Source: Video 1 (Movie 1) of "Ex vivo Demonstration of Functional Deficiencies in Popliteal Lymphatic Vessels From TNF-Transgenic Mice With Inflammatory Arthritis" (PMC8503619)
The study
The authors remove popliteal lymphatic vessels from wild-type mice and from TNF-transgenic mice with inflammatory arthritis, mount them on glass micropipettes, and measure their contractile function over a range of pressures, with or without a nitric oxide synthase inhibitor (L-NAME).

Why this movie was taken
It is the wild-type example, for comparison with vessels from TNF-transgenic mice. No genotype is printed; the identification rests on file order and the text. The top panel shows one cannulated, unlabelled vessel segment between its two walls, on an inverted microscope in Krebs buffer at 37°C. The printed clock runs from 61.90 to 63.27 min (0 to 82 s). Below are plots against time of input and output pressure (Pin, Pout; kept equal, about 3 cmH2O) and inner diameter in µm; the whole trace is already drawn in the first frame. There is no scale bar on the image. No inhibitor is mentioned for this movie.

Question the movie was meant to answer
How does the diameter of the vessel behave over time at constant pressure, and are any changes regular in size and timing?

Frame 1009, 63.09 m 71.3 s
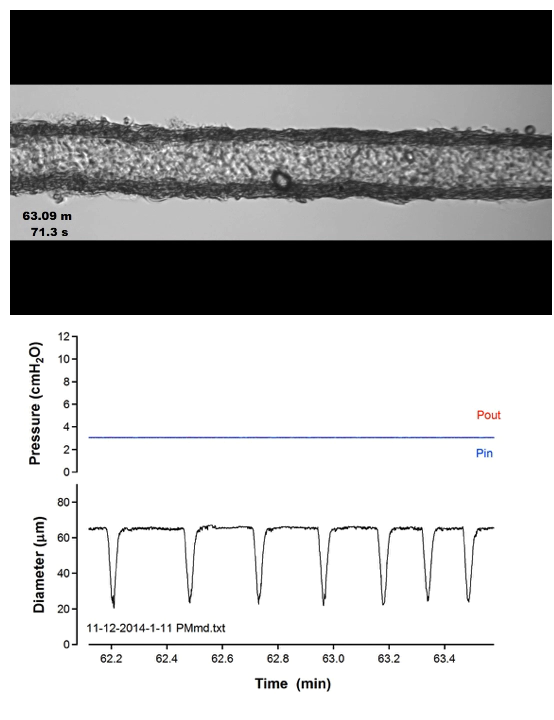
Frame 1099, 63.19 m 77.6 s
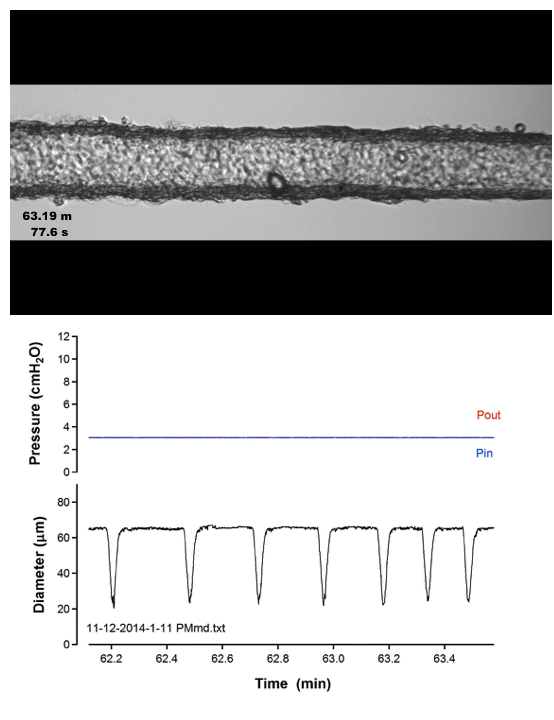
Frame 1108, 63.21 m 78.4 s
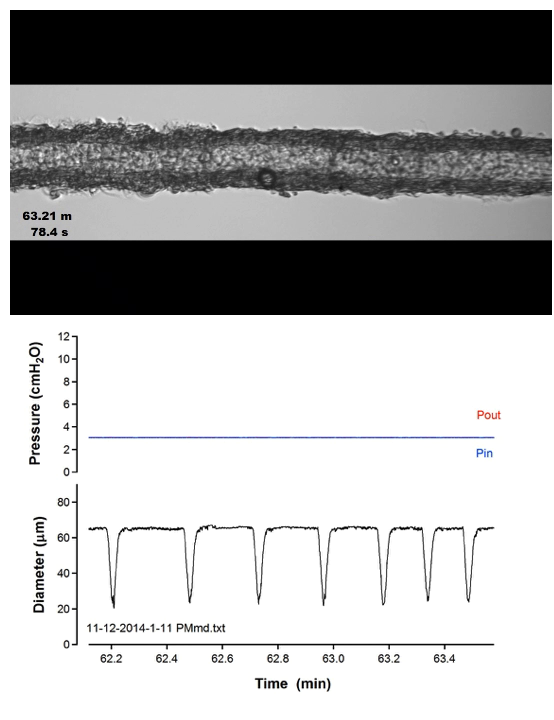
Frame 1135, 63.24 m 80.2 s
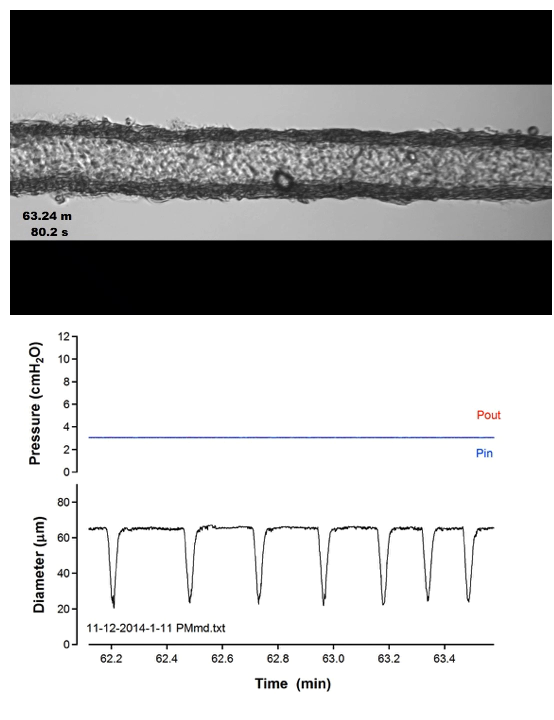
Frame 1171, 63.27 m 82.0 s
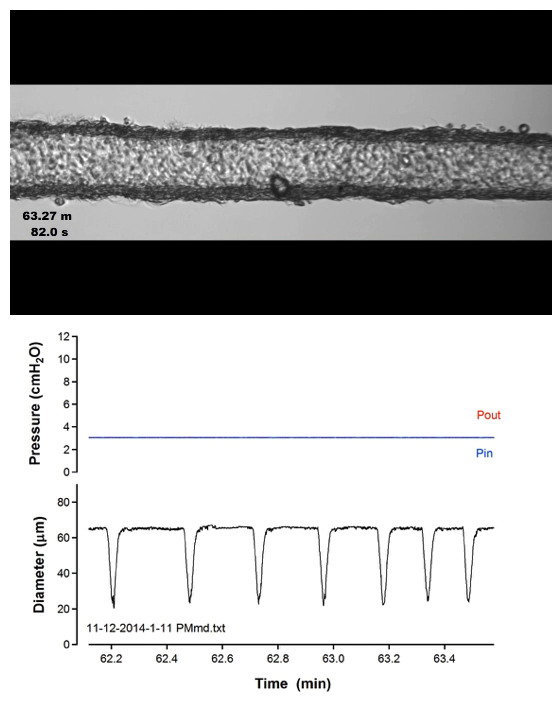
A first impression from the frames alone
The seventh contraction runs the opposite way along the vessel. Seen: before beats 1-6 the wall slides toward the leading end, and where it was measured that end closes slightly first. At 77.6 s, with the lumen still fully open, the wall slides 3-5 µm toward the trailing end. The trailing half is then narrower at 78.1 s (69% against 76%) and 78.4 s (52% against 61%). Known: isolated mouse lymphatics can hold two pacemaking sites, often at the cannulated ends. Inference: a second site at or near the trailing end won this beat. In the body, a wave that changes direction against fixed valves could alter how well each beat ejects. The closing lag is near the time resolution, but two independent signs (tug and closing order) reverse together.

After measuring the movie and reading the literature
One lymph vessel beat runs the opposite way
In one healthy mouse lymph vessel at steady pressure, six of seven contractions close the right side of the picture first and one closes the left first, which fits a second pacemaker site, a behaviour already published for this vessel.

A collecting lymphatic vessel pumps by contractions that sweep along its wall from wherever a muscle cell fires first. In this wild-type popliteal segment the first reader saw six contractions begin on the right and a seventh on the left. In the pixels this is true for 1 of 7 beats, in one vessel.

Two things could not be tested: no calcium or voltage was recorded, and the tied ends of the vessel are out of view. What follows is about motion; the pacemaker is inferred.

The movie holds about four distinct images per second, so the delay across the field is shorter than one image. It can still be measured by interpolating each point's closing curve and comparing beats at the same points. In beats 1-6 the right side closes first, with slopes of -27 to -31 ms per 100 pixels by outer diameter and -36 to -43 by lumen darkening; in beat 7 they are +9 and +22. Following the sliding wall, beat 7 departs from the rest by 31 and 69 ms per 100 pixels, and no other beat by more than about 4 and 8. Resampling the ordinary beat at every phase of the slow clock never produces such a slope. Separately, the wall is tugged right at the start of all six earlier beats and left in beat 7, from an unchanged resting position. Contraction size is the same.

The best explanation is a different starting site to the left. Where it lies is open. The first narrowing is in mid-field, the left third gives no clear direction, and relaxation still begins on the right, though less strongly. A start within the field or near-simultaneous firing of two sites remains possible. Beat 7 follows the shortest interval (8.6 s), but one event cannot link rhythm to direction.

The expanded TNF-transgenic vessel keeps its order in 8 of 8 beats. The collapsed vessel contracts too weakly for closing order to be judged, though its early motion never reverses.

The source paper plots this trace at one position and none of its five figures shows direction. The behaviour is already published: in control mouse popliteal vessels at equal pressures, PMC7600536 shows two contractions from the downstream end followed by one from the upstream end, and at most two sites per vessel. Rat vessels also mix directions (PMC12148206). The finding is sound but known. Its use is a caution: a diameter trace at one position cannot reveal the switch.

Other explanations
1. Same wave direction, changed axial mechanics. Against: closing order reverses also after following the wall; the resting wall before beat 7 lies within about 0.25 px of its place before beat 2, no more than before other beats. For: axial force itself is unmeasured. About 0.05.
2. Start inside the left or middle field, or near-simultaneous firing of two sites. For: mid-field first narrowing, shallow slope, inconclusive left third. Against: the whole wall, left part included, is pulled left. Still a different starting site; about 0.35 within the main explanation.
3. 4 Hz sampling or repeated frames. Against: beats 1-6 fall at scattered sampling phases yet agree, and resampling cannot move the slope by more than about 2 ms/100 px. About 0.02.
4. Outside disturbance. Against: no movement before frame 1099 and a full-size contraction follows. About 0.03.

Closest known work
PMC7600536 (Castorena-Gonzalez 2020), opened: control mouse popliteal lymphatic, equal pressures 2 cmH2O; two contractions start downstream, the third upstream (Fig 2); at most two sites, one usually dominant; measures switching probability. Same: vessel, preparation, one-beat reversal. Differs: 3 cmH2O, short field, single-valve segment, and the axial tug as a marker. Nothing of biological substance is left as new.
PMC12148206 (2025), opened: rat mesenteric segments, mostly backward at equal pressures, mixed directions within one vessel.
PMC12425481 (2025), opened: isolated vessels typically show single initiation sites unless damaged or uncoupled; this pulls slightly the other way.

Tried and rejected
Inner diameter from the darkest wall points failed at systole; outer diameter and lumen brightness were used. Fixed-position timing left residuals of 58-78 ms because the wall slides; following the wall cut them to about 33 ms and kept the result. Texture matches below about 0.6 were not used. Locating the start within the field: inconclusive. Change of beat size: none. Direction switching in Video 3: amplitude too small to claim.

